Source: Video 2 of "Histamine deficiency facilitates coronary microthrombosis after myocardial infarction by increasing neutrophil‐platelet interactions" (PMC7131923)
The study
The authors compare wild-type mice with mice lacking histidine decarboxylase (HDC, the enzyme that makes histamine), and study platelets, neutrophils and clotting in small vessels.

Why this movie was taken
It is intravital fluorescence microscopy of the exteriorised mesentery of an anaesthetised HDC-EGFP mouse. Green marks HDC-expressing cells, mostly neutrophils and some monocytes. Red marks washed donor platelets labelled with DiD and injected into the tail vein. Donors were wild-type in Video 2 and HDC-knockout in Video 3; which applies here is not certain. Filter paper soaked in 10% FeCl3 is laid on a chosen arteriole for 1 min to injure it. Filming covers 1 min before, 1 min of treatment and 25 min after, one frame about every 5.24 s; the printed clock ends at 26:54. Single panel, scale bar 250 µm.

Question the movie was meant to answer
What do the labelled platelets and the green cells do in and around the vessel before and after the injury, where and when?

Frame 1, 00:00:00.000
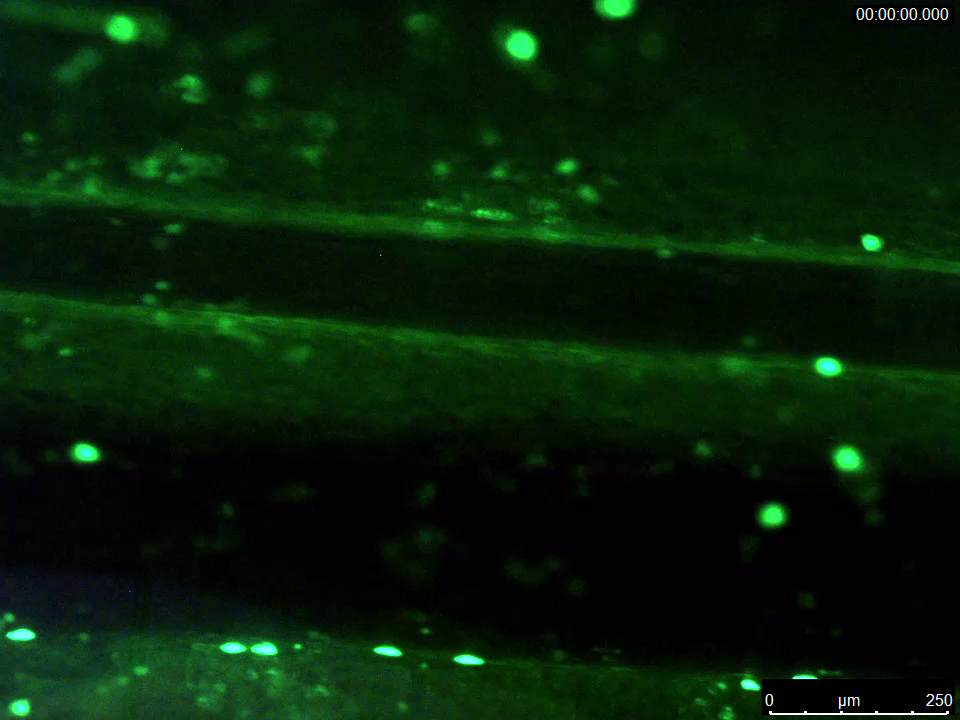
The mesentery is at its pre-injury baseline, with two roughly parallel vessels running through thin connective tissue. The narrower one is probably the arteriole: two sharp, fibrous walls bound a lumen about 140 µm across by the scale bar. The broader, thinner-walled one beside it is probably its companion venule. Both lumens look dark, probably because the blood absorbs light and fast-moving cells blur out.

In healthy vessels, endothelial nitric oxide and prostacyclin keep platelets quiet, arterial flow sweeps cells past, and leukocytes roll mainly in venules. FeCl3 will disrupt this through oxidative and red-cell-dependent damage that makes the wall adhesive and procoagulant. The test is whether platelets then build a thrombus and whether HDC-expressing cells, potential histamine sources, join it.

For now, no DiD-platelet aggregate is visible in either vessel, which fits intact endothelium, though single flowing platelets could escape detection. HDC-EGFP cells are already present: very bright round ones scattered across the field, spindle-shaped ones lined up along the venule's outer margin, and dimmer groups beside the arteriole. Neutrophils and monocytes are expected, but the largest, brightest cells could be perivascular mast cells, which also express HDC. One frame cannot show which are resident, adherent or circulating.

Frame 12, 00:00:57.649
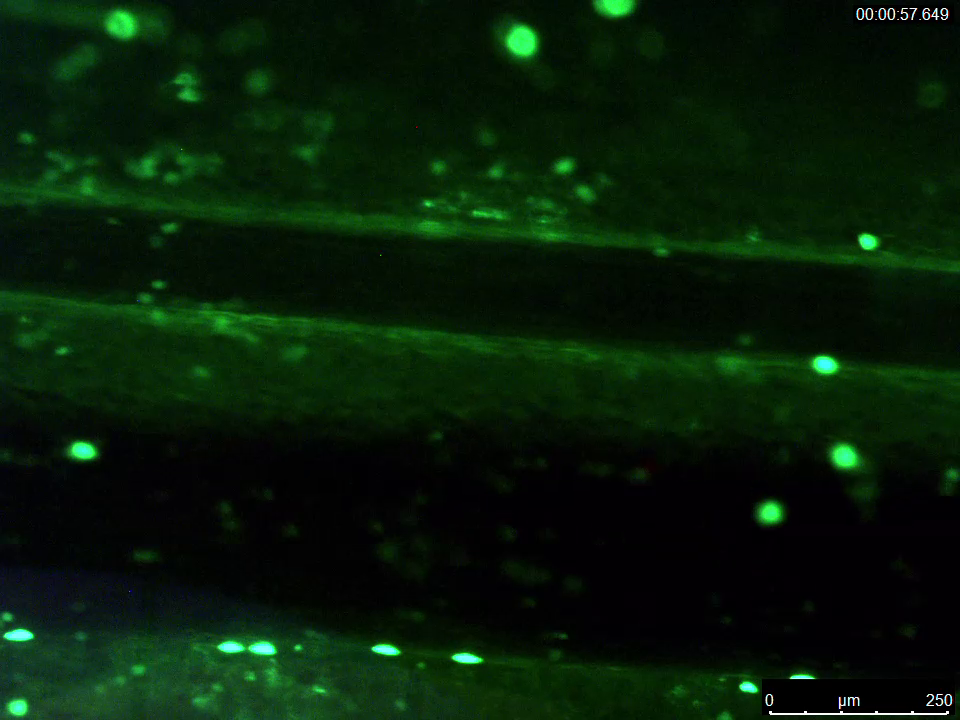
The pre-injury circulation stays quiet in the arteriole, while the venule carries a steady traffic of HDC-EGFP leukocytes. Many dim cells in the venule occupy new positions every few seconds, a turnover that fits rolling or slowly flowing neutrophils and monocytes. They cannot be followed individually at this frame rate, so speed and direction remain unknown. In other exteriorised mesenteries, surgical handling alone brings P-selectin to the venular surface and starts rolling, so this is probably a mildly activated baseline.

A few dim patches over the venule persist, as do the bright round and spindle-shaped cells and the groups beside the arteriole. That favours resident or firmly held cells; the brightest look too large for neutrophils even allowing for blur, strengthening the mast-cell guess.

One faint DiD spot lies near a dim HDC-EGFP cell in the venule, possibly a passing platelet, but one frame cannot show binding. No platelet aggregate has formed, and arteriolar calibre is unchanged, consistent with intact endothelium.

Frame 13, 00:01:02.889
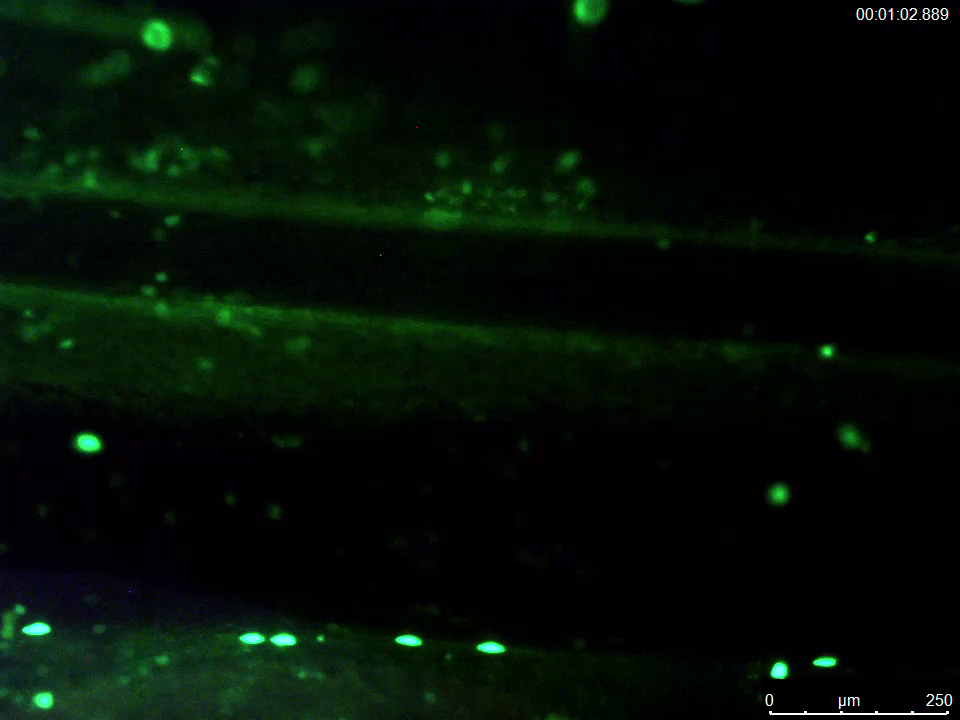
The tissue is pushed and pulled within one frame interval, most likely as the FeCl3 paper is laid on, at about the scheduled minute. The connective tissue flanking the arteriole slides along the vessel by up to roughly 100 µm, and the venule's outer margin by about 30 to 50 µm. The spindle-shaped HDC-EGFP cells there keep their spacing as they go, so they are anchored in tissue, not crawling or carried by blood.

HDC-EGFP signal falls sharply at one end of the arteriole, in nearby cells and walls together. That uniform loss probably reflects the paper or iron blocking light, or defocus. Acid from FeCl3 could also quench EGFP, so this is not evidence of cell death or degranulation.

Dim leukocytes still change position in the venule where the view stays brighter, but their apparent scarcity cannot be read as slower traffic. The faint DiD spot is gone, consistent with passage or dimming. The arteriole shows neither constriction nor platelet aggregate; any endothelial damage is only beginning.

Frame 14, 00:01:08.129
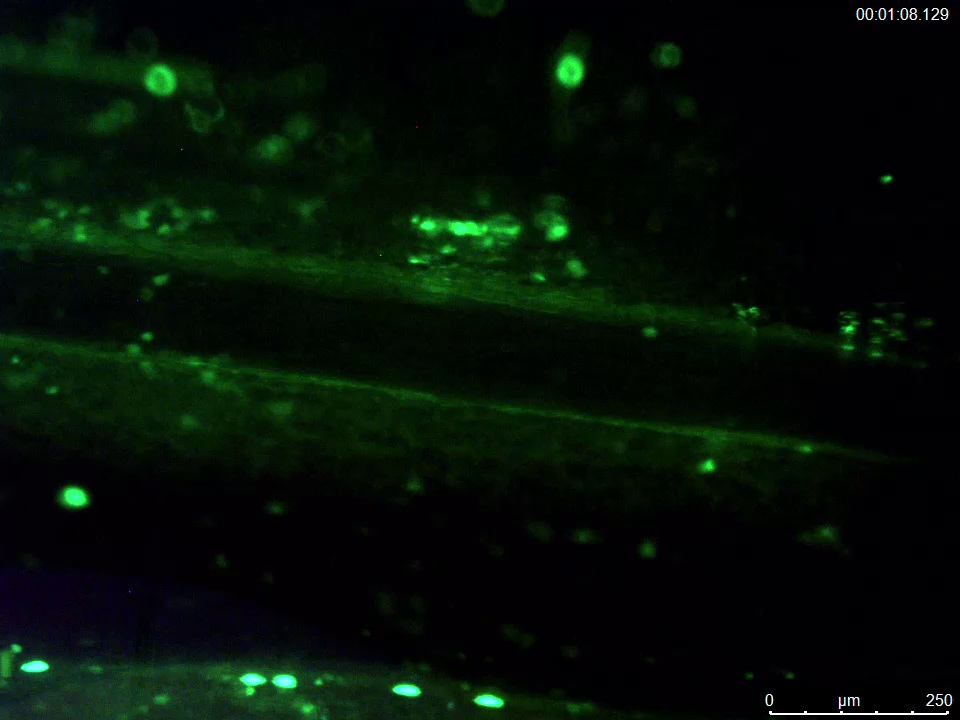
The mesentery is still being shifted and strained, most likely by the wet FeCl3 paper, and no platelet response has begun. Vessels and connective tissue move together by about 50 to 80 µm across most of the field, and further near the shadowed end of the arteriole. The arteriole keeps nearly the same calibre, so no clear constriction has started.

HDC-EGFP cells overlying the arteriolar lumen travel with its walls, so they are attached to the vessel or its covering rather than flowing. Several dim cells over the venule also keep their spacing, suggesting adherence or a position outside the blood. The position changes I read as leukocyte traffic in the last note may therefore have been partly tissue motion.

The cells beside the arteriole brighten and look fragmented, while the nearby wall sharpens. Refocusing and motion probably explain this better than recruitment or degranulation within five seconds. No DiD-platelet aggregate is visible; the single fixed red point ignores the tissue shift, so it is probably a camera pixel.

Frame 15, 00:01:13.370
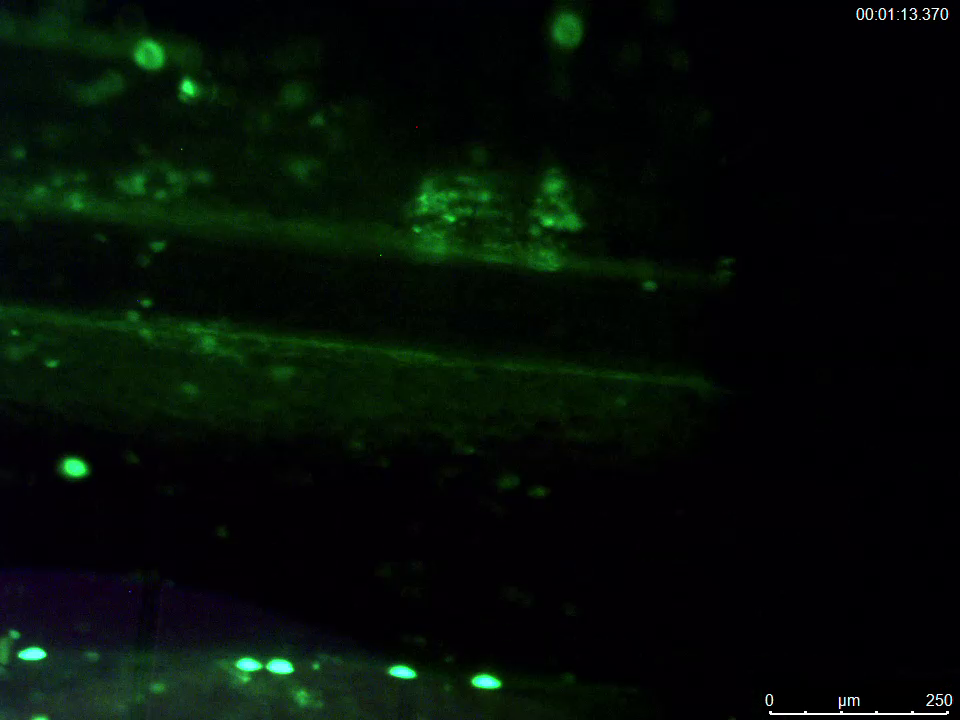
The arteriole is still in its FeCl3 exposure, and the cover over it now extends about 250 µm further along the vessel. Both walls and the HDC-EGFP cells beside them vanish together at a steep edge, which favours the paper or iron solution blocking light. Diffusing iron alone would hardly advance that far in five seconds, though a spreading wet film could, and some acid quenching remains possible. Oxidative endothelial injury is probably starting under the cover, out of sight.

The visible arteriole shifts sideways by about 40 to 50 µm with its calibre essentially unchanged, so it shows no spasm. HDC-EGFP cells over its lumen keep their spacing with the walls, again as attached cells.

A bright cell above the arteriole is probably not a new arrival: a faint ring lay there before, allowing for tissue shift. Refocusing probably also turns the bright row of cells beside the wall into a speckled patch; degranulation cannot be inferred. No DiD-platelet aggregate is visible.

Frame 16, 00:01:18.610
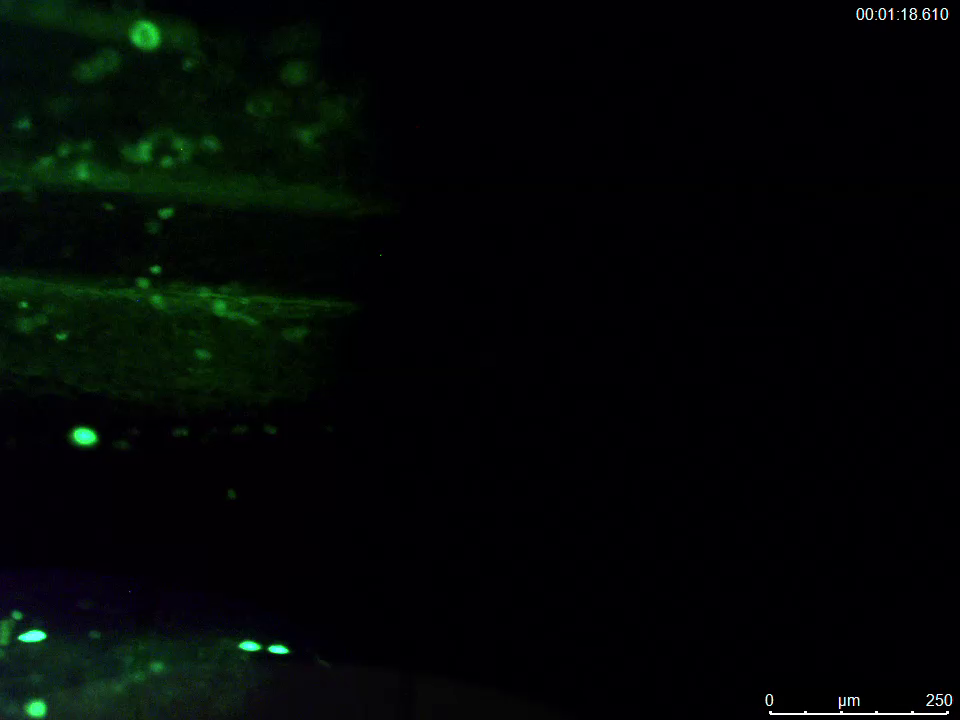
The FeCl3 exposure now covers most of the arteriole in view, so any early endothelial damage is happening out of sight. The cover's edge advances about another 500 µm along the vessel in five seconds. Arteriolar walls, connective tissue and even very bright spindle-shaped HDC-EGFP cells disappear behind it together, strengthening the case for the paper sliding across rather than iron diffusing, quenching or killing cells.

The uncovered arteriole shifts sideways by about 45 µm, yet keeps nearly its earlier calibre and shows no spasm. HDC-EGFP cells over its lumen again move with the walls. One dim cell over the venule follows almost the same path, suggesting it is adherent or outside the blood. The venule's outer margin moves only about 25 µm, so the tissue is being strained unevenly.

A short row of dim HDC-EGFP cells stands out along the venule's near edge. These could be leukocytes at the wall, but refocusing may have revealed them, so recruitment remains unproven. No DiD-platelet aggregate is visible in the uncovered part.

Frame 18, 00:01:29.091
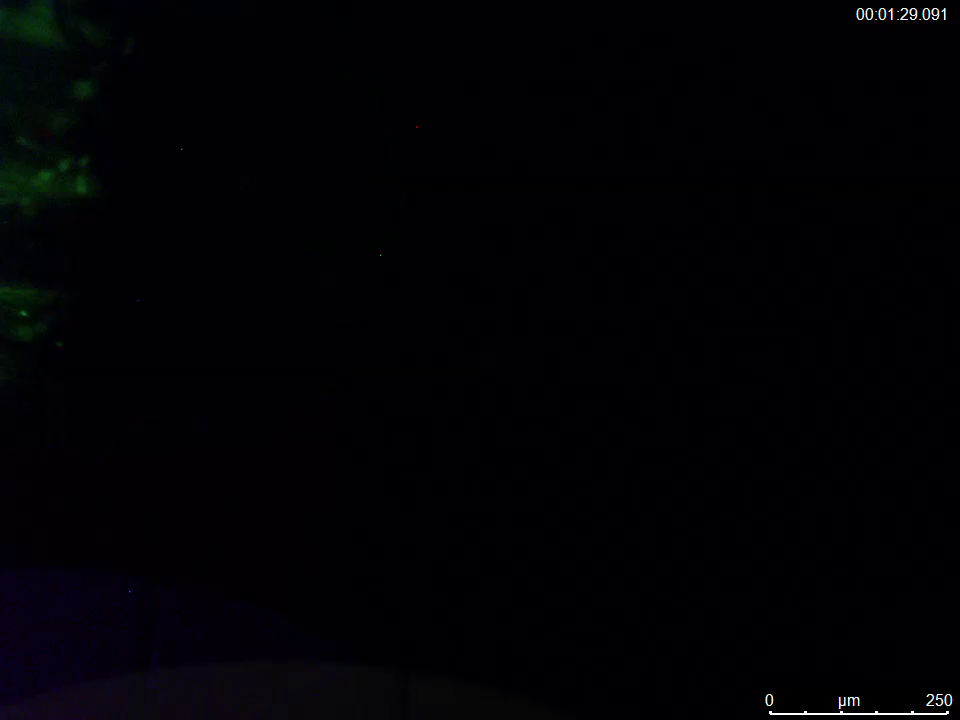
The FeCl3 exposure is about half a minute old, and nearly all of the arteriole is now covered, so whatever the iron is doing to its endothelium is hidden. The tissue lay almost still for five seconds, then the cover advanced about 400 µm. Even the brightest HDC-EGFP cells along the venule's outer margin vanished, consistent with blocked light rather than cell death.

That pause gave a cleaner test of attachment. HDC-EGFP cells over the arteriolar lumen and one dim cell over the venule held their positions, so they are adherent or outside the blood. Most of the dim row along the venule's near edge disappeared before the cover reached it. These may have been leukocytes rolling or carried past, but slight defocus could also have hidden them.

The remaining sliver of arteriole is at most about 10 µm narrower, within what uneven strain could produce, so spasm is not established. A very faint DiD smudge beside it is too weak to call platelet adhesion; no aggregate is visible.

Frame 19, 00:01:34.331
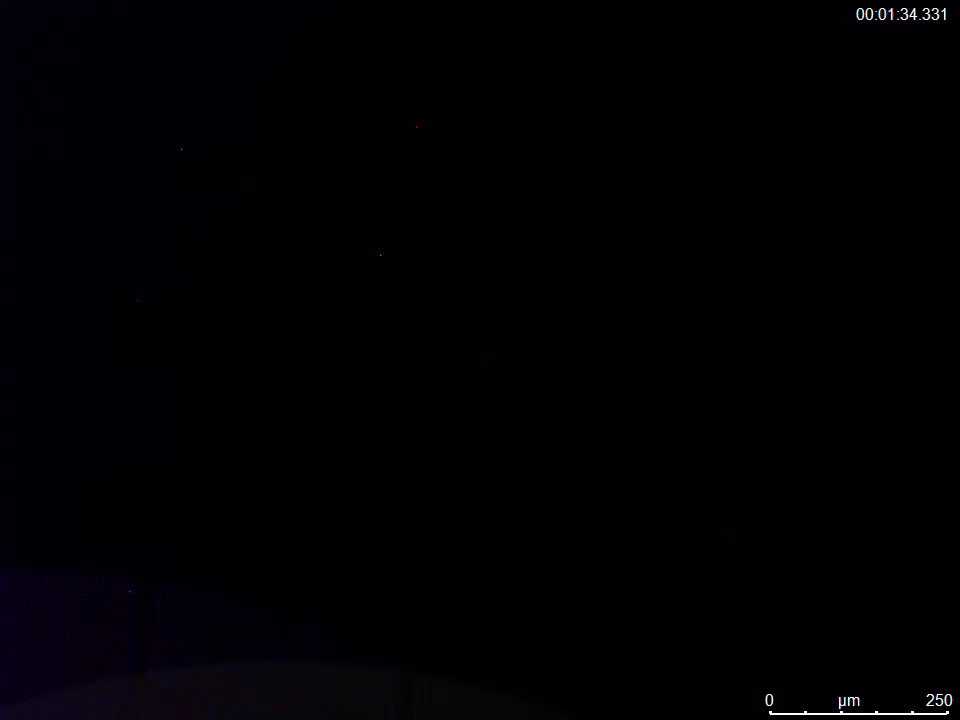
The FeCl3 exposure continues about half a minute in, but neither vessel can now be seen, so the wall's response is entirely hidden. Over the last five seconds the remaining sliver of arteriole, the venule and the HDC-EGFP cells beside them all disappeared together. Cells in different tissue layers would not all die or empty at once, so the advancing paper blocking light remains the best explanation, although a shuttered or reduced excitation light would look the same.

The very faint DiD smudge beside the arteriole vanished too, so it can be neither confirmed as platelets nor dismissed. The fixed red point persists unchanged without any visible tissue, which strengthens the case that it is a camera pixel.

In other FeCl3 models, red cells and platelets can attach to the treated wall within minutes or sooner. That could already be starting here, but this dark period is not evidence for or against a thrombus, spasm or leukocyte recruitment.

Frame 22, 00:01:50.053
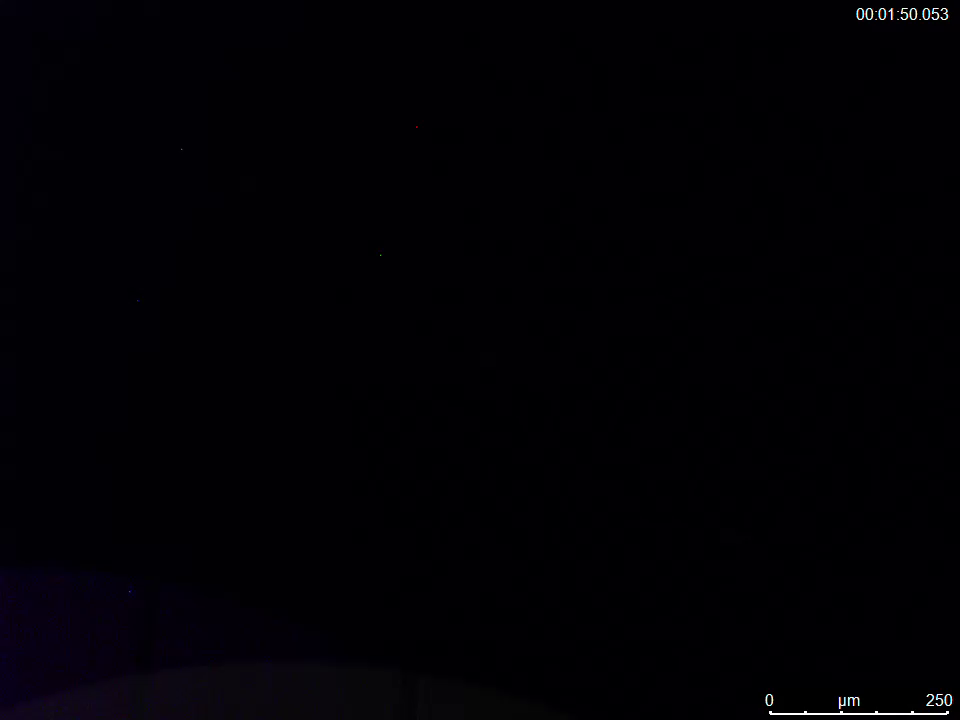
The arteriole is about three quarters of a minute into its FeCl3 exposure, if that began with the first tissue shift, and its response is still hidden. For about 16 seconds no vessel wall, HDC-EGFP cell or DiD-platelet signal can be made out. The faint arc-edged glow and isolated points stay fixed, so they are probably stray light and camera pixels rather than tissue; the red point should not be counted as a platelet.

Underneath, iron is probably still reaching the vessel wall. In other FeCl3 models, positively charged iron species bind blood proteins and red cells, forming deposits that capture platelets, alongside endothelial damage. Neither process can be timed here.

This unchanging darkness fits blocked light or reduced excitation equally well, so my earlier preference for the paper as the cause of the final blackout gains no support. Once the view returns, the telling signs will be DiD platelets fixed to the arteriolar wall and whether the same HDC-EGFP cells remain.

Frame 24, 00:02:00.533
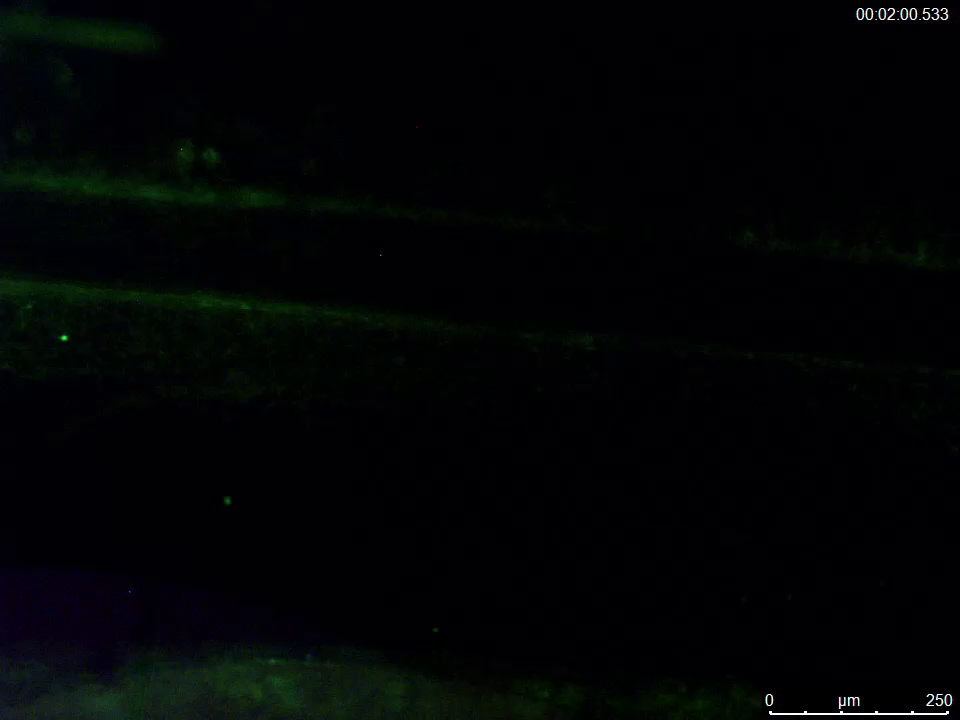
The arteriole comes back into view about a minute after the first tissue shift, with no visible thrombus. It stays hidden until at least 00:01:55, then both walls reappear within one frame, on schedule for lifting the paper; restored excitation light could contribute. The wall-to-wall distance is still about 130 to 145 µm, so marked spasm or collapse is unlikely, although endothelial damage itself remains invisible.

Most HDC-EGFP signal is lost compared with baseline. Two pale round cells remain beside the arteriole and small bright spots lie between the vessels. One body over the venule sits within about 15 µm of a fixed cell seen before injury, so it is probably the same attached cell, and it is still distinct. EGFP dims in acid, and FeCl3 solution is strongly acidic, so quenching is plausible elsewhere; residual iron, defocus and cell damage also fit. The dim walls argue against selective loss of HDC-expressing cells.

No DiD platelets are visible in either vessel yet. Iron-bound blood proteins and red cells may already be making the wall adhesive, but small deposits could be missed in this dim view.

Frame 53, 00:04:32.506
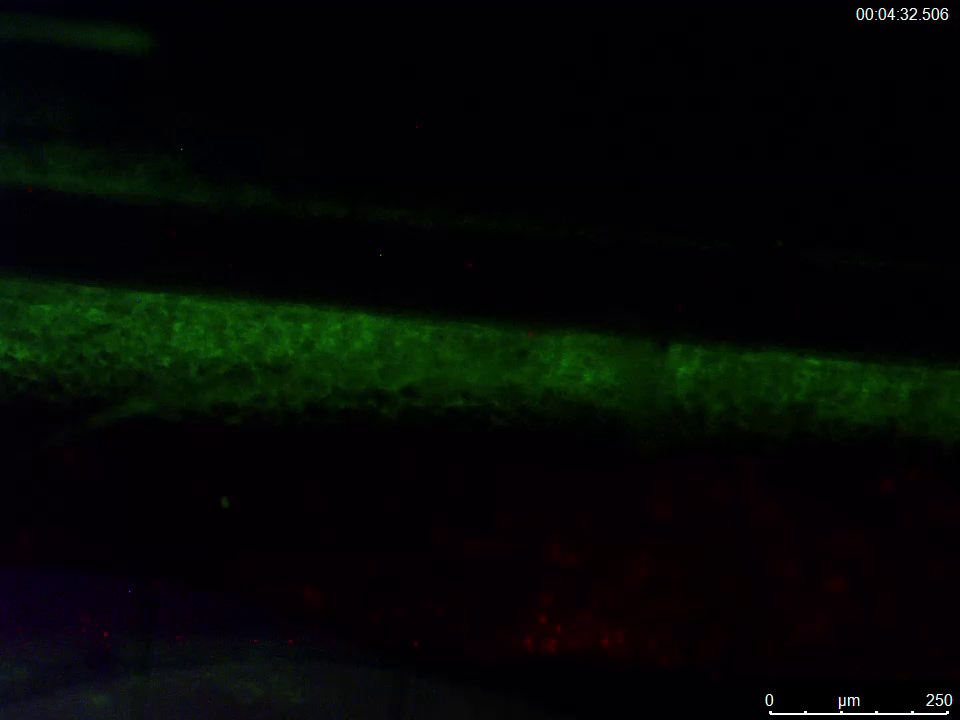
DiD-labelled platelets now lie in the companion venule, not in the arteriole. Scattered patches several hundred micrometres long appear all at once between 2:00 and 2:05 and mostly keep the same pattern over the next half minute. Such an abrupt, fixed pattern suggests platelets already adherent to injured wall, laid down within seconds or hidden until the view cleared. By 2:52 a speckled cluster roughly 150 µm long also sits near the outer margin and holds its place through 4:32. The paler patches fade, through detachment, bleaching or defocus, so this is not a steadily growing thrombus.

The arteriole stays open in outline at nearly unchanged calibre. It carries only sparse DiD spots; a couple stay put and may be single adherent platelets. Faster arteriolar flow may limit deposition, though flow cannot be measured here.

Tissue between the vessels brightens about tenfold into a honeycomb around dark, rounded spaces, while distinct HDC-EGFP cells fade. Leukocyte influx would add discrete cells, so autofluorescence of iron-damaged tissue, leaked EGFP or refocusing fits better. The one distinct HDC-EGFP body over the venule was already fixed there before injury; recruitment to the platelets is not evident.

